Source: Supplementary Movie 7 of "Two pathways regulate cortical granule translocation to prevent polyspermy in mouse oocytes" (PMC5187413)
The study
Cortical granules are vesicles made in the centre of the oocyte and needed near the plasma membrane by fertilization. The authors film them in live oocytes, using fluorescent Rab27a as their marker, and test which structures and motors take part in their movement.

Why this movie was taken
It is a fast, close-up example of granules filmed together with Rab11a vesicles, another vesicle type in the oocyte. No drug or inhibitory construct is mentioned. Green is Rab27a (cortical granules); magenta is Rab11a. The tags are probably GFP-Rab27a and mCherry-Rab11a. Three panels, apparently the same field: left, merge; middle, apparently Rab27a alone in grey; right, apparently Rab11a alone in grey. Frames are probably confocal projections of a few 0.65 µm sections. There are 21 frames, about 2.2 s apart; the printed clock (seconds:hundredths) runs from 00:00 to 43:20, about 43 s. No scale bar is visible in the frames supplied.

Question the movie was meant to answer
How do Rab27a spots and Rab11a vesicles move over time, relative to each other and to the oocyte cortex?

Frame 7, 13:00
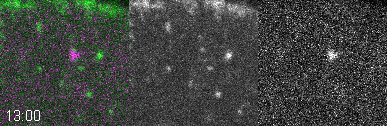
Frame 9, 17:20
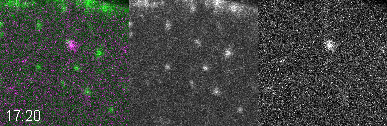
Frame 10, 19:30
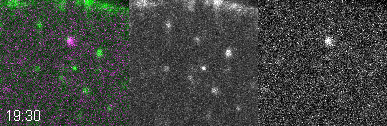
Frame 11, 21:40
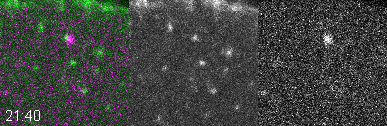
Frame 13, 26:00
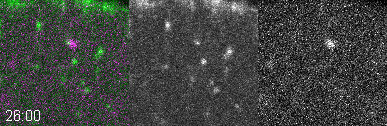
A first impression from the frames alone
The deep granules share a reversible sideways sway that matches the pair's retreat, so the reversal may be network recoil rather than a motor change. Seen: from about 13:00 to 21:40 several deep Rab27a spots without Rab11a (the former companion, the granule beneath it, the faint one to the side and the deepest one) slip to the same side, some with slight outward creep. From 21:40 to 28:10 they largely return. The Rab11a vesicle shows the same sideways excursion, and its only inward retreat falls in the return phase. Bright granules near the cortex sway little. Inference: deep cytoplasm deforms and springs back as a patch while the cortical side stays anchored, perhaps because vesicles pulling on the actin meshwork load it elastically. The notes treated the sideways slip and the reversal mostly as separate events. The last outward runs (30:20 onward) occur while the deep granules are nearly still, so those runs are better evidence of motor transport than the reversal is.

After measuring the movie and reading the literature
Some neighbouring egg granules briefly sway sideways together
In one movie of a live mouse egg, four of seven tracked granules and a passing transport vesicle drifted to the same side together and partly came back, but none of the seven clearly moved inward during the seconds when the vesicle stepped back toward the egg's interior.

The first reader saw several deep cortical granules slip sideways with a travelling Rab11a vesicle and return, and proposed that the vesicle's inward step was the network springing back.

Two tests the idea needs cannot pass here. Actin is not labelled, so the carrier is untested. And when all seven tracked granules are counted, sideways coherence is not significant (p 0.07).

What is seen: in one episode, 4 of 7 granules moved 3.3-7.5 px (0.3-0.7 µm) to the same side over about 9 s, and the Rab11a vesicle 3.8 px, with a localisation error of 0.2-0.4 px. They came back 1.1-3.6 px within about 4 s. The cortex and two bright granules did not follow sideways, so this is not stage drift, although one bright granule did creep outward. For the four swaying granules, coherence beats window-scanned nulls (p 0.001-0.004), but they were chosen beforehand, and with the five non-bright granules, dropping one of two key members lifts p to 0.05-0.06. I put the shared sway at 70%.

The recoil explanation fails for the main point. While the vesicle and its granule retreat about 4.4 px (0.4 µm), 0 of 7 other granules move inward beyond error. Subtracting neighbour motion halves the sideways return but not the retreat. Against my reading, all seven step inward one frame later, when the vesicle is already moving out; delayed recoil is therefore not ruled out, but the lagged correlation disappears without the former companion (0.40 to 0.08). Anchoring by depth fails too: a granule that does not sway lies deeper than the pair. The reader was right that the last outward run occurs with deep granules nearly still.

No clear repeat was found: 0 of 2 other movies. Unselected tracks give only weak co-motion in Movies 7 and 8, and an apparent control against myosin Vb-inhibited difference in Movie 9 shrank within error once cortex jitter was removed.

The source paper already concludes that granules are mostly bound to an actin network whose motion depends on myosin Vb. Fig. 4b, apparently this field, plots the retreat without comment. Figs 3 and 5 and Supp. Figs 3 and 5 treat granules singly. Vesicles moving with their actin mesh are known in fly oocytes, and active diffusion in mouse oocytes.

What remains is one probable, small example of granules carried together, cause untested, and a retreat specific to the pair. Labelled actin filmed with granules at this rate would decide.

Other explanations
1. Elastic recoil of a deep patch, cortical side anchored (first reader). For: the retreat falls at the turn of the sway; all 7 spots step inward one frame later; by frame 14 the radial residual is only 1.5 px if C is counted (3.1 px without C). Against: 0 of 7 move inward with the pair in frames 11-13; at 13->14 the pair goes the other way; y correlation at one-step lag is 0.40 with C but 0.08 without it; return incomplete; B lies deeper than the pair yet does not sway. 15% for the retreat.
2. Pair-specific radial event (motor detachment, track switch, a pulled filament). For: both channels retreat alike, neighbours do not. Against: no motor or track is visible, so this is by exclusion. 60%.
3. Stage, frame or whole-oocyte movement. Sideways: against, cortex, A and B do not follow. Radial: not fully excluded; y steps of all seven share a weak component (scan p 0.014) including A and B, although the cortex moves only 0.1 px per frame. About 3% for the sway; it does not produce the retreat, since it ran the other way.
4. Chance alignment of independent active walks. For: few, pre-chosen granules; p 0.07 for all seven; no clear repeat. Against: p 0.001-0.004 for the chosen set with three null models. 25%.
5. Viscous flow instead of a mesh. For: it also carries several granules, unevenly. Against: partial reversal within about 6 s. 20%; not separable here.
6. Tracking error. Error 0.2-0.4 px against 3-7 px. C's identity at frame 14 (8 px jump) is the one doubtful link.

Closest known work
Nearest opened: PMC5187413 (source; text and Figs 3-5, Supp. Figs 3, 5). Same: granules bound to a moving actin network driven by myosin Vb. Left as new: one episode in which 4 of 7 granules and a Rab11a vesicle move sideways together, and a radial retreat that the neighbours do not share.
PMC5688094 (passages opened), Drosophila oocyte: motions of cytoplasmic F-actin and vesicles correlate; advection plus active diffusion. Same: cargo moves with its network. Differs: other species, microtubule-driven flow, ensemble method, no single reversible episode.
PMC7054987 (passages opened), mouse oocyte: active diffusion of oil droplets in the meshwork; elastic and viscous moduli by optical tweezers. Differs: large passive objects over hours; no granule co-motion in the passages read.
PMC2850365 (abstract only): fluctuating forces on endosomes in a viscoelastic cell interior; other cells, microtubules.
Schuh 2011 and Holubcova 2013 on Rab11a vesicles and network dynamics were not found by my searches and not read; they may already show network co-motion.

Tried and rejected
- Recoil as cause of the inward step: 0 of 7 neighbours share it; subtraction leaves it.
- Depth-graded anchoring: B deeper than the swaying pair.
- Coherence of all seven spots: x 0.22, p 0.07, not significant. With A and B but not F, 0.21, p 0.14.
- Radial coherence: C, D, E, G not significant after scanning (p 0.13), but all seven 0.34, p 0.014, and unscanned with A, B 0.31, p<0.001. This weak shared y motion includes the bright granules and is unexplained.
- Before the episode (frames 1-8): x correlation -0.16, so the measure does not report co-motion everywhere.
- Unselected automatic tracks, Movie 7: best window starts at frame 6, 0.26, p 0.01 before correction for 8 windows; Movie 8 0.16, p 0.017 for 6 windows; Movie 9 control 0.33, p 0.053 for 3 windows. No window in any movie below 0.01. Over the whole of Movie 7 after drift removal 0.09 (CI -0.01 to 0.20) at one step.
- Myosin Vb effect in Movie 9: raw 0.22 (CI 0.09-0.38) against 0.00 (CI -0.11-0.11), but control-panel cortex jitters 0.4 px per step; after drift removal 0.09 (CI 0.00-0.22) against 0.04 (CI -0.05-0.17), all pairs. Dropped.
- My first statement that A and B 'stayed put': true sideways only.

